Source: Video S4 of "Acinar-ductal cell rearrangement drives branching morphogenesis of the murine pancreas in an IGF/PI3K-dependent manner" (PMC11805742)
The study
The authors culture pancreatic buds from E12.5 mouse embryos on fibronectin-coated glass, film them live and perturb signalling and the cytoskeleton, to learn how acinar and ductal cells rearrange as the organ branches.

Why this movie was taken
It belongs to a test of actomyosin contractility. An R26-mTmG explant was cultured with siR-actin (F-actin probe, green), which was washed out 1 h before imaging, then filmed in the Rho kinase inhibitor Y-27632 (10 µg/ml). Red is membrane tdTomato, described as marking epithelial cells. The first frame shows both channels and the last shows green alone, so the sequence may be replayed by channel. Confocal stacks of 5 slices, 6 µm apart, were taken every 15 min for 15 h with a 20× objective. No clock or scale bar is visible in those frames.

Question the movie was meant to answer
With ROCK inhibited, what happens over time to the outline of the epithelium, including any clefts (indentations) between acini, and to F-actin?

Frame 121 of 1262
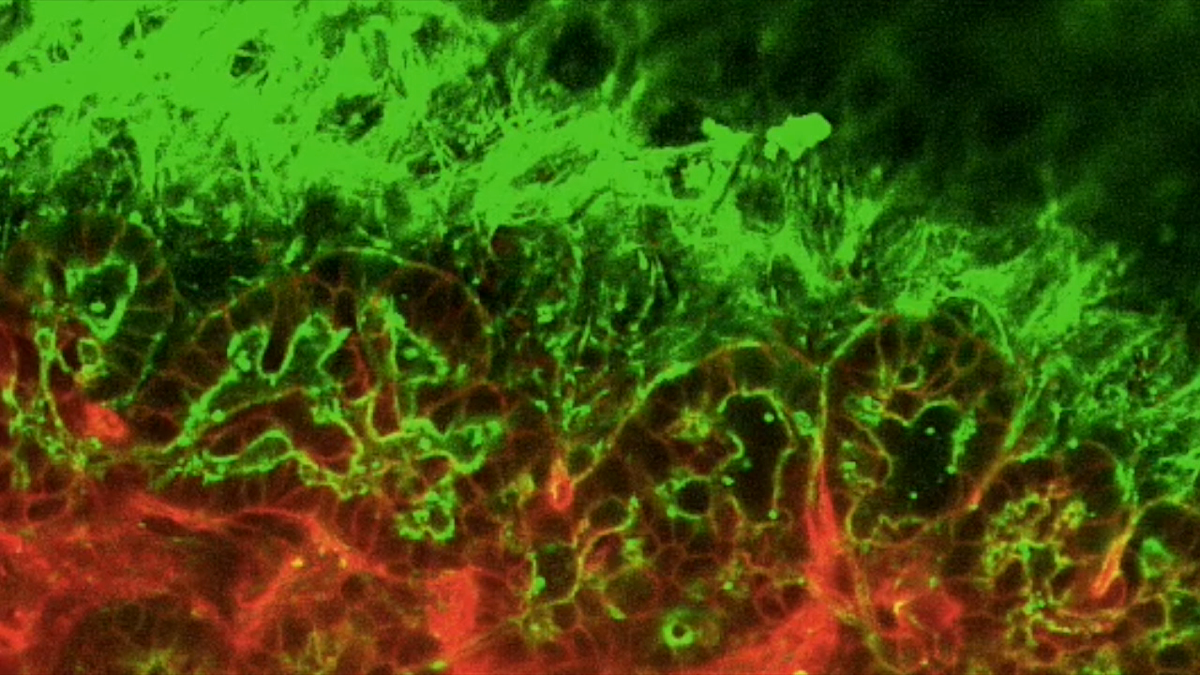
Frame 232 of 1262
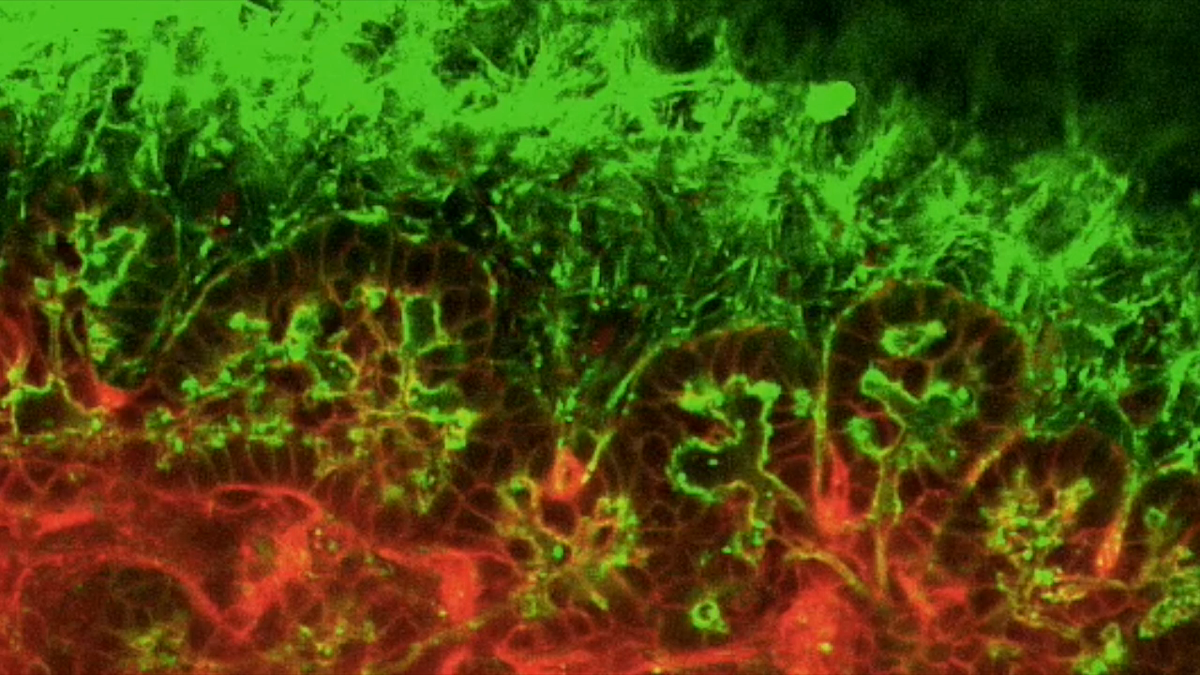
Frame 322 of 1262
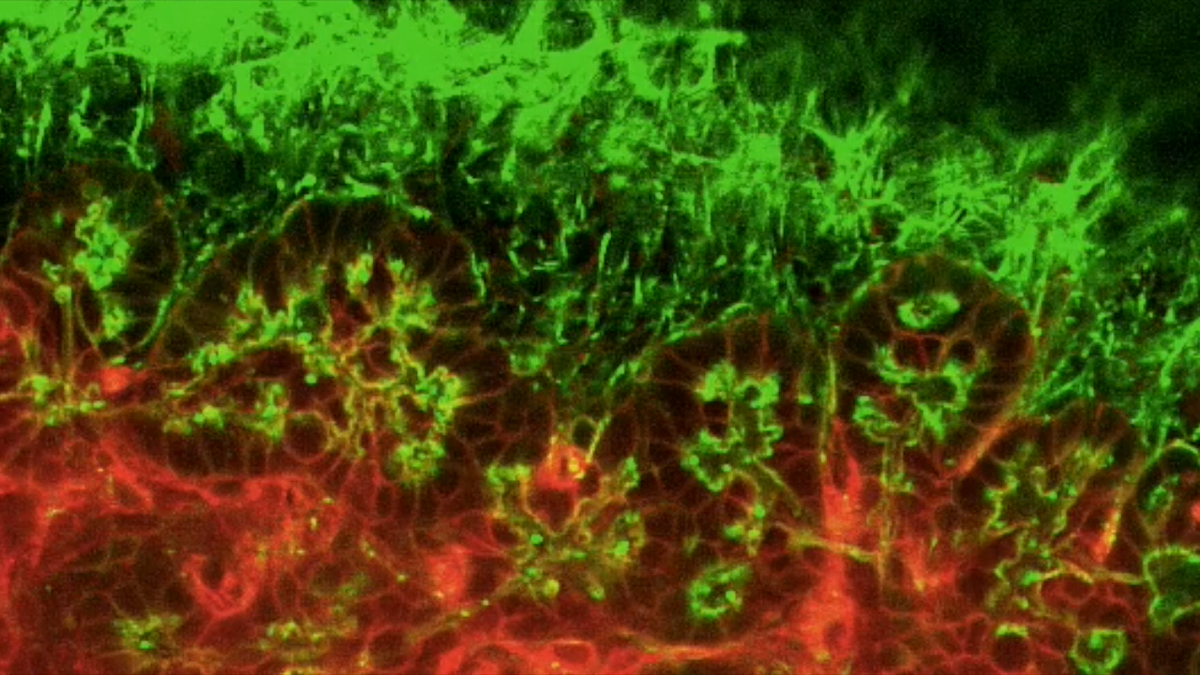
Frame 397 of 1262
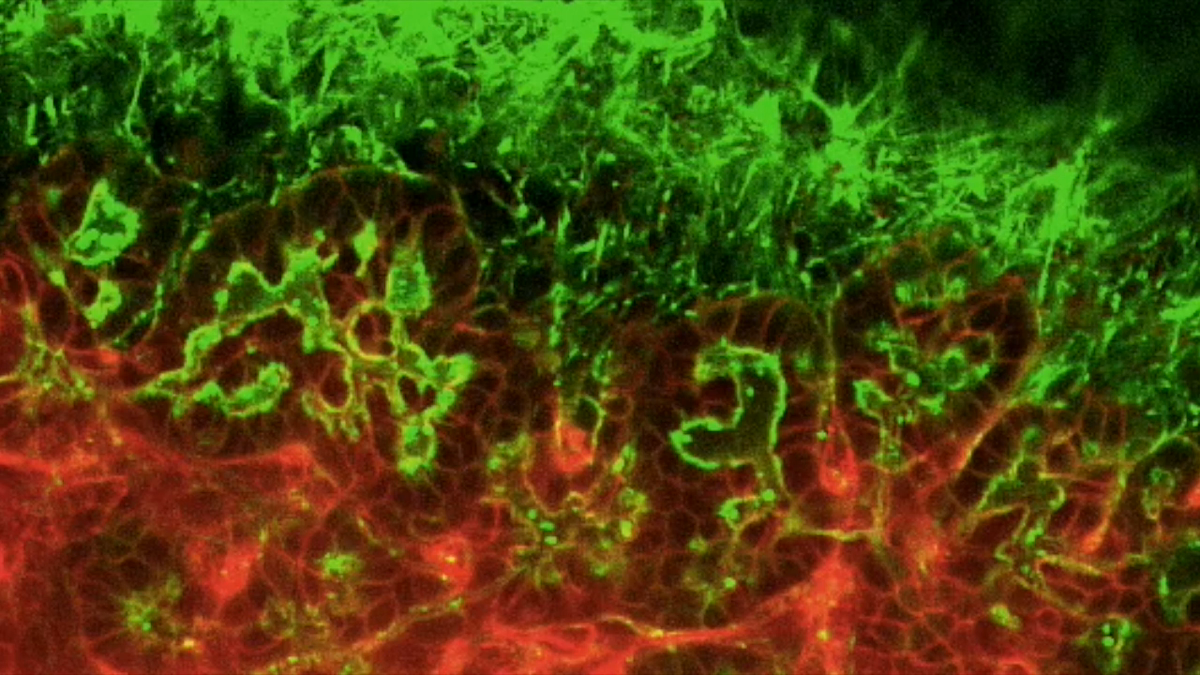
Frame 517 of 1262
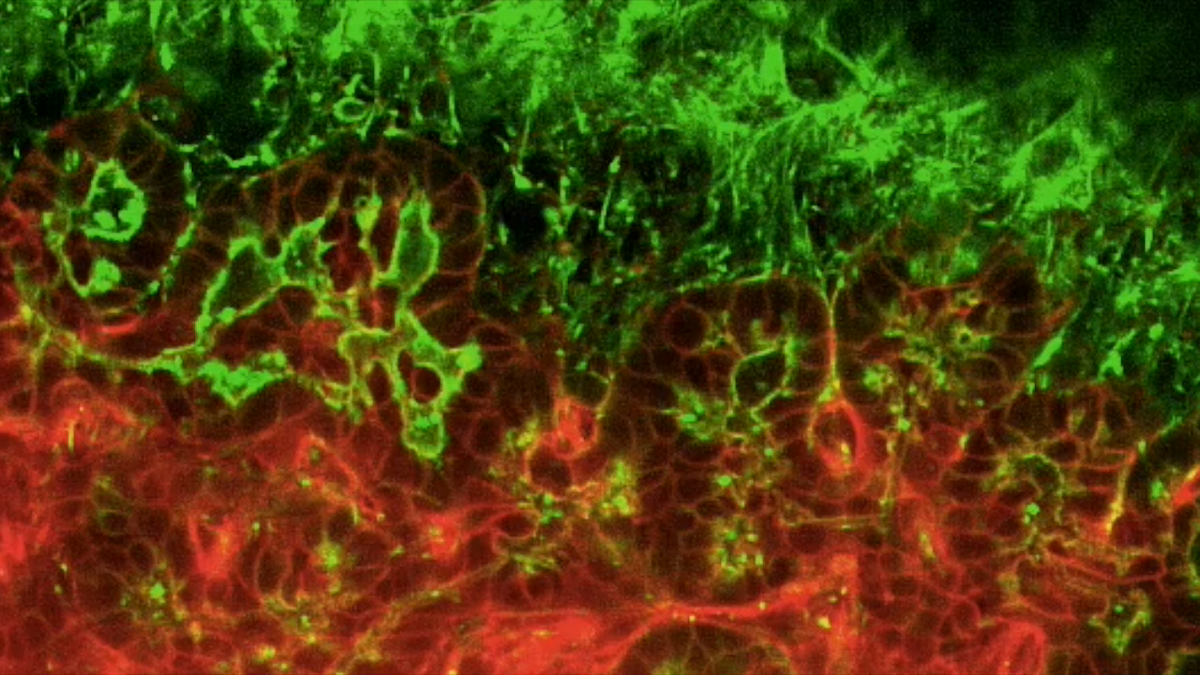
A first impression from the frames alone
Lumens collapse near-synchronously, with folding seen first in the broad acinus. Seen: both domes hold wide, smooth lumens at 121-153 (694-704) and are crumpled by 185 (736). The notes place the step between two consecutive images, at 157/727, with the broad acinus and deeper branch already folding by 719. Known: mouse pancreatic epithelium at this stage is reported to be leaky to dextran. Inference: the lumens may share a connected fluid compartment that drained through one breach or opened junction, or a pressure drop may have spread along the network. It occurs early in the recording, so delayed drug action, handling or recovery from probe washout could be the trigger.

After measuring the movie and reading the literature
Two neighbouring pancreatic buds' cavities collapse together
In one embryonic mouse pancreas treated with a ROCK inhibitor, the wide cavities of two neighbouring buds vanish between two consecutive images while a third bud's cavities partly reopen, so the collapse looks local rather than a draining of the whole network.

What cannot be tested comes first. No tracer, z-stack or matched control with wide lumens is available, so fluid loss, leak, connection and drug effect are all inferred. The abrupt paired collapse is one event in one explant, and it did not repeat.

At the start of this ROCK-inhibitor movie two neighbouring domes hold wide smooth lumens. One image later, at frame 157, both are gone: 1726 px to below detection on the left, 3846 px to essentially none on the right. The step stands out: image correlation inside the domes drops to 0.30 and 0.32 from medians of 0.82 and 0.89, while the broad acinus (0.87), deep tissue and stroma (0.89) are ordinary. This excludes a global focus jump but not a local shift of the domes in depth. Apical actin crowds, and the outer edge dips inward on three of three arcs, about 2% on two and more on a third, poorly matched one. Most of the lost lumen area is taken up by wall.

The first reader's wider story fails in part. The broad acinus is folded early, but at the domes' step its lumens reopen; they close about five images later. One breach emptying one network would not do this. The domes were not steady beforehand, and the left one partly reopens.

The second treated movie shows slower collapse in two of two acini measured. One shrinks over about six images; the other shrinks, swells into a smooth sphere and shrinks again. Neither has an abrupt step, and they are out of phase. In the untreated movie none of three acini has one, but its lumens start narrow and folded, so it cannot serve as a test of the drug.

I favour local, reversible deflation (about 60%), with a shared duct behind the domes' pairing less certain (about 35%); strands that seem to meet below them are suggestive only. Local depth shift, cell-driven shape change and recovery from handling or washout remain open.

The paper reports clefts only: text, Methods, Figure 2, mmc1.pdf and mmc9.pdf do not mention lumen collapse. The nearest paper opened shows pancreatic organoid lumens collapsing when made permeable, and leaky early explants; its spherical organoids stay sealed in Y-27632, which counts against the drug alone opening junctions. So this is a real event of a known kind. What remains new is the out-of-phase collapse and refilling of neighbouring acini, in two explants.

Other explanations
1) Global focus or stage jump, about 3%: neighbours register normally at the step (0.87-0.89). 2) Local z-movement of the two domes, about 15%: the drop in correlation to 0.30 and the small outline change would fit; the later branched actin pattern is a collapsed-lumen shape, which argues against it, but one plane cannot exclude it. 3) Active change in the cells (swelling, lost cortical tension, altered height) that expels fluid without a leak, about 22%: taller wall fits, but passive relaxation after deflation looks the same. 4) Drug-specific cause: cannot tell. Seen in 2 of 2 treated and 0 of 1 untreated explants, but the control has no wide domes. Against drug alone opening junctions: spherical pancreatic organoids grown in 10 uM Y-27632 keep sealed inflated lumens. 5) Transient dilation from handling or probe washout, relaxing to the usual folded state: compatible with the main reading and not excluded; re-inflation in S5 shows it is not the whole story.

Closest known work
Nearest opened: PMC12807866 (passages read). Same: pancreatic epithelium, wide smooth lumen collapsing to a folded one when permeability rises (cCPE, capsaicin), with dextran entry; explants at E11.5 and E13.5 leaky, sealed by E15.5; cut main ducts given about 2 h to close. Different: induced collapse in organoids; the passages I read do not describe two neighbouring acini collapsing in one step or acini re-inflating out of phase in ROCK-inhibited explants. That, in two explants, is what is left as new. Not opened: Tallapragada et al. 2021 (PMC8419000), inflation-collapse dynamics in intestinal organoids, unavailable, title only; PMC12238380, abstract opening only. The cited Jackson preprint on pancreatic lumen remodelling was not found and may overlap.

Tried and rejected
Whole-network drainage (broad acinus reopens as domes close; S5 acini out of phase). Global focus change and splice. Automatic lumen area in the control: rejected, dark cells pass the threshold, so the control's lumens are judged by eye and by step correlation (minima 0.79, 0.70, 0.65 against medians 0.86, 0.79, 0.82). Looking for the same abrupt step in S5 came out negative: minima 0.56 and 0.55 against medians 0.67 and 0.71. A check returned no output and was replaced by checks. Literature searches 27, 29, 34-36 and 39 gave no report in ROCK-inhibited explants.

